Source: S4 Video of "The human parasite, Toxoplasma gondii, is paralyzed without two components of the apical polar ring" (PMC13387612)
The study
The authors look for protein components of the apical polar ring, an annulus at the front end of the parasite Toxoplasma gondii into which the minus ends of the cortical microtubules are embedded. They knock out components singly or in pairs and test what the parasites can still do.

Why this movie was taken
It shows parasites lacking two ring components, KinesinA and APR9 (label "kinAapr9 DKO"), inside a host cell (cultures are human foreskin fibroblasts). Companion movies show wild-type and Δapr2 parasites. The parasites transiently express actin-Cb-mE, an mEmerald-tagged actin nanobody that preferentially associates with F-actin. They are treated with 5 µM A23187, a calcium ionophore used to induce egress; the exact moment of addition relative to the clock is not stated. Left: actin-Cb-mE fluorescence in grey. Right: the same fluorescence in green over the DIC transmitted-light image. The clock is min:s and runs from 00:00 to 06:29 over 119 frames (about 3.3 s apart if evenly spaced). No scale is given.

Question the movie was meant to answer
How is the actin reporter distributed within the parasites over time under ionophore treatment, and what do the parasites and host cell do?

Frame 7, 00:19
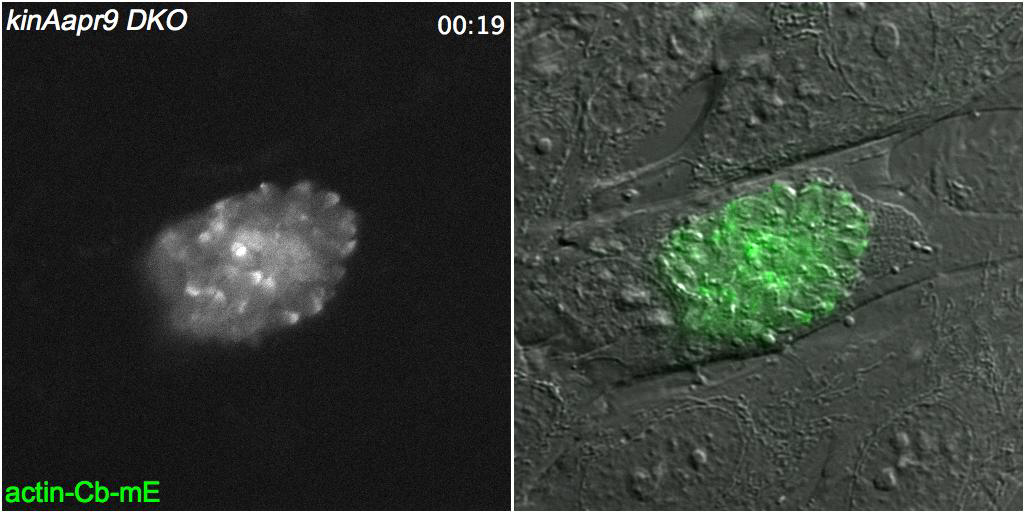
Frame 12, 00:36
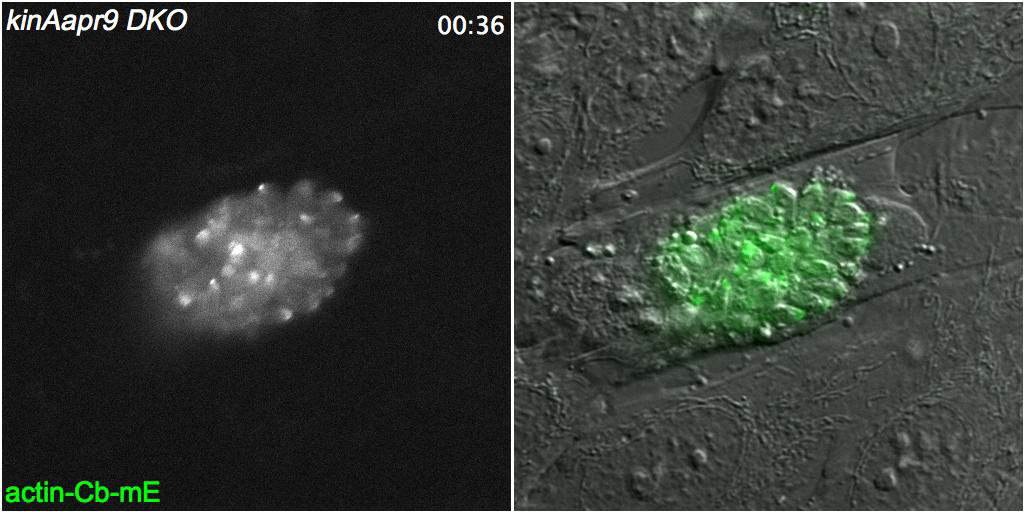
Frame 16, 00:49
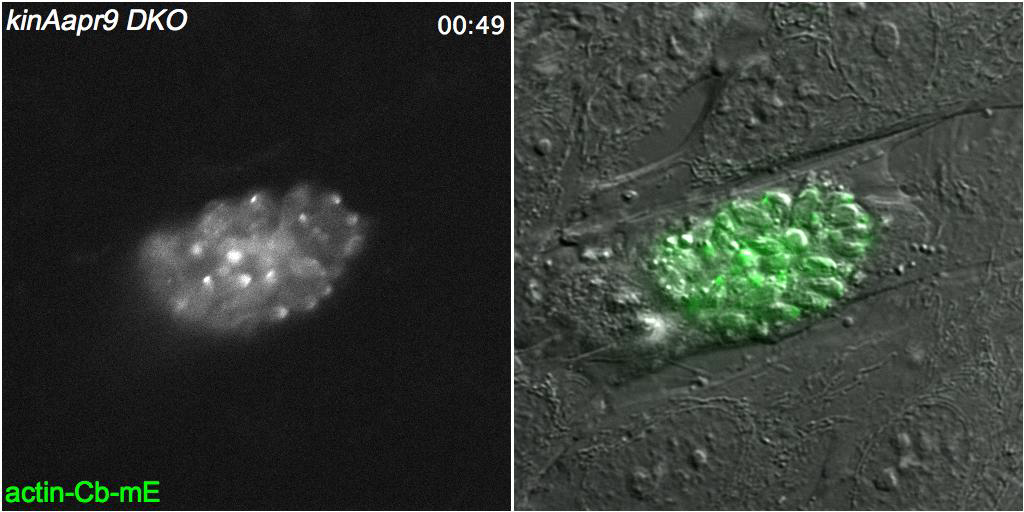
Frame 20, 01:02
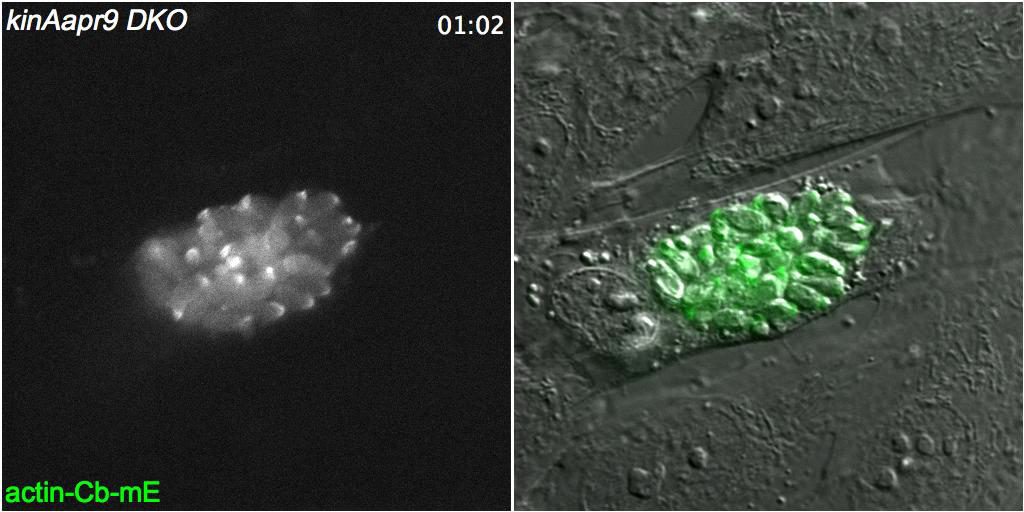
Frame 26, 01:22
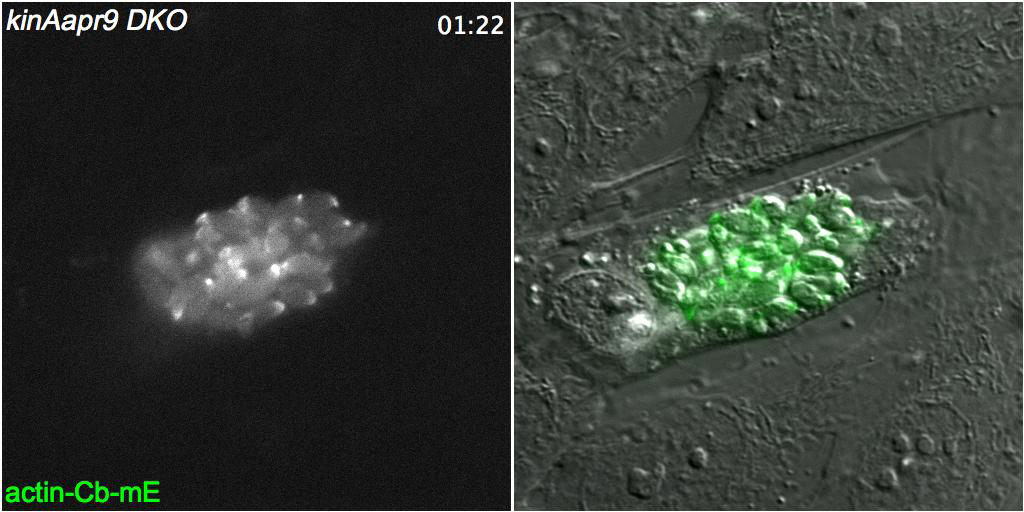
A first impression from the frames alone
F-actin reporter lodges at outward-facing, probably apical, ends for minutes with no visible rearward sweep. Seen: actin-Cb-mE is diffuse at 00:00. It forms caps at outward ends by 00:19 and compact tips by 00:36-01:02, and several flank tips hold until about 04:00. No signal travels along a cell body. Known: FRM1 nucleates F-actin at the conoid and myosins carry it to the basal end; under A23187, wild type accumulates this reporter basally. Inference: without KinesinA and APR9, assembly or retention at the front may be uncoupled from rearward transport, perhaps because a disrupted apical polar ring no longer hands filaments from conoid to pellicle. This would give the ring a role in actin flux beyond anchoring microtubules. The weak point is that outward need not mean apical in a large, disordered vacuole.

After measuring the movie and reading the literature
Actin caps at parasite fronts: already reported
In one host-cell vacuole of Toxoplasma lacking two apical ring proteins, an actin reporter sharpens into spots at the outward, probably front, ends of the parasites within about a minute, which the source paper itself reports and marks with arrows in its Figure 6C.

Stimulated Toxoplasma is thought to assemble actin filaments at its front and drive them rearward. The first reader saw the actin reporter stay at outward ends in parasites lacking KinesinA and APR9 and proposed that a damaged apical ring no longer passes actin back.

The limits come first. There is one vacuole of this genotype, no pole marker and no turnover measurement, so pole and mechanism are inferred.

What is seen is that flank signal sharpens from crescents to compact tips in about a minute. Its rim score goes from 1.59 to 3.05 by frame 7 and 5.18 by frame 20, the last step partly by refocusing. The number of flank spots does not rise (16 at frame 1, 17 at frame 20), and the score falls to 3.32 by the end. Signal is reported at 15 of 17 tips late in the movie, but tracks merge into 11 places and 31 of 60 control rim positions also score positive. Flank signal lasts for minutes; the fate of each tip is not established.

No strong inward-moving spot was found in 15 of 17 tips over frames 20-74, where an injected spot was found; two were inconclusive. Faint or earlier flow remains possible. Wild type shows no visible travelling front either, although its reporter ends up in the centre, so lack of a sweep does not set the mutant apart. Interior spots also grow (1.62 to 6.19), and could be basal pools or the fronts of tilted cells.

That outward means front is likely. In the paper's Fig 7A, 8 of 8 double-mutant parasites in an ordered vacuole point their apices outward (my reading). The Δapr2 rosette shows outward tips, the wild type the reverse.

The reader's mechanism is therefore only partly supported: reduced conoid protrusion fits it, but excess assembly or slow turnover fits as well. The cap cannot by itself account for paralysis, as Δapr2 parasites form caps and still move.

The finding is not new. The source text reports the apical cap in this mutant and cites this video; Fig 6C arrows the tips at 01:00 and 06:09; the Discussion gives KinesinA, APR9 and APR2 a part in apical actin distribution. The wider idea, that ring integrity controls actin flux, appears in the RNG2 paper, and wild-type basal accumulation in a 2019 paper. What is left, tip lifetime and the identity of interior spots, is a refinement that this movie cannot settle.

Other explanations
1) Flank tips are mostly basal: about 7%. For: no marker; a reviewer also found the ends hard to tell. Against: Fig 7A 8 of 8 outward apices, Δapr2 rosette.
2) Mixed poles, with flank tips apical and some interior spots basal, so rear transport is partly intact: about 40%, compatible with the main explanation. For: growing interior puncta. Against: interior spots could equally be apical ends of tilted cells; not assignable.
3) Excess assembly or slow turnover at the front, transport intact: about 30%; needs photobleaching.
4) Focus, drift or scaling as the whole cause: under 5%. It explains part of the frame 16-20 step and the 76-94 gaps; it does not explain the rise over frames 1-7 or the opposite control behaviour.
5) Caps last only because cells stay put: about 10% as sole cause; Δapr2 caps form before exit, but persistence could be helped by immobility.

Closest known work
PMC13387612 (source; opened): same movie, same finding; nearest. PMC12671742 (RNG2, opened at passages): says APR2 downregulation severely disrupts apico-basal F-actin flux and that ring integrity is critical to control it; same idea, different gene. PMC6372287 (opened at passages): progressive basal F-actin accumulation in egressing wild type and FRM1-driven flux; no ring mutant in the passages read. PMC4711953 (MyoH, opened at passages): model in which MyoH at the conoid hands over to MyoA; no such actin-cap result in the passages read. Ren et al. PNAS 2024 (APR2) was not found in the searches and not opened; known only through checks. Left as new: only rough persistence numbers and the growing interior spots, neither conclusive.

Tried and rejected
Focus or scaling as full cause. Radial profile as a flux test: shows the wild-type and Δapr2 end states but no travelling front in any genotype. First version of the tip-following test returned no output; rerun as a check. A check tracks as proof of single-tip persistence: withdrawn, because a check shows merging and a high null rate. Absolute rim scores across genotypes: not compared, because brightness and thresholds differ; only direction of change within each movie is used.

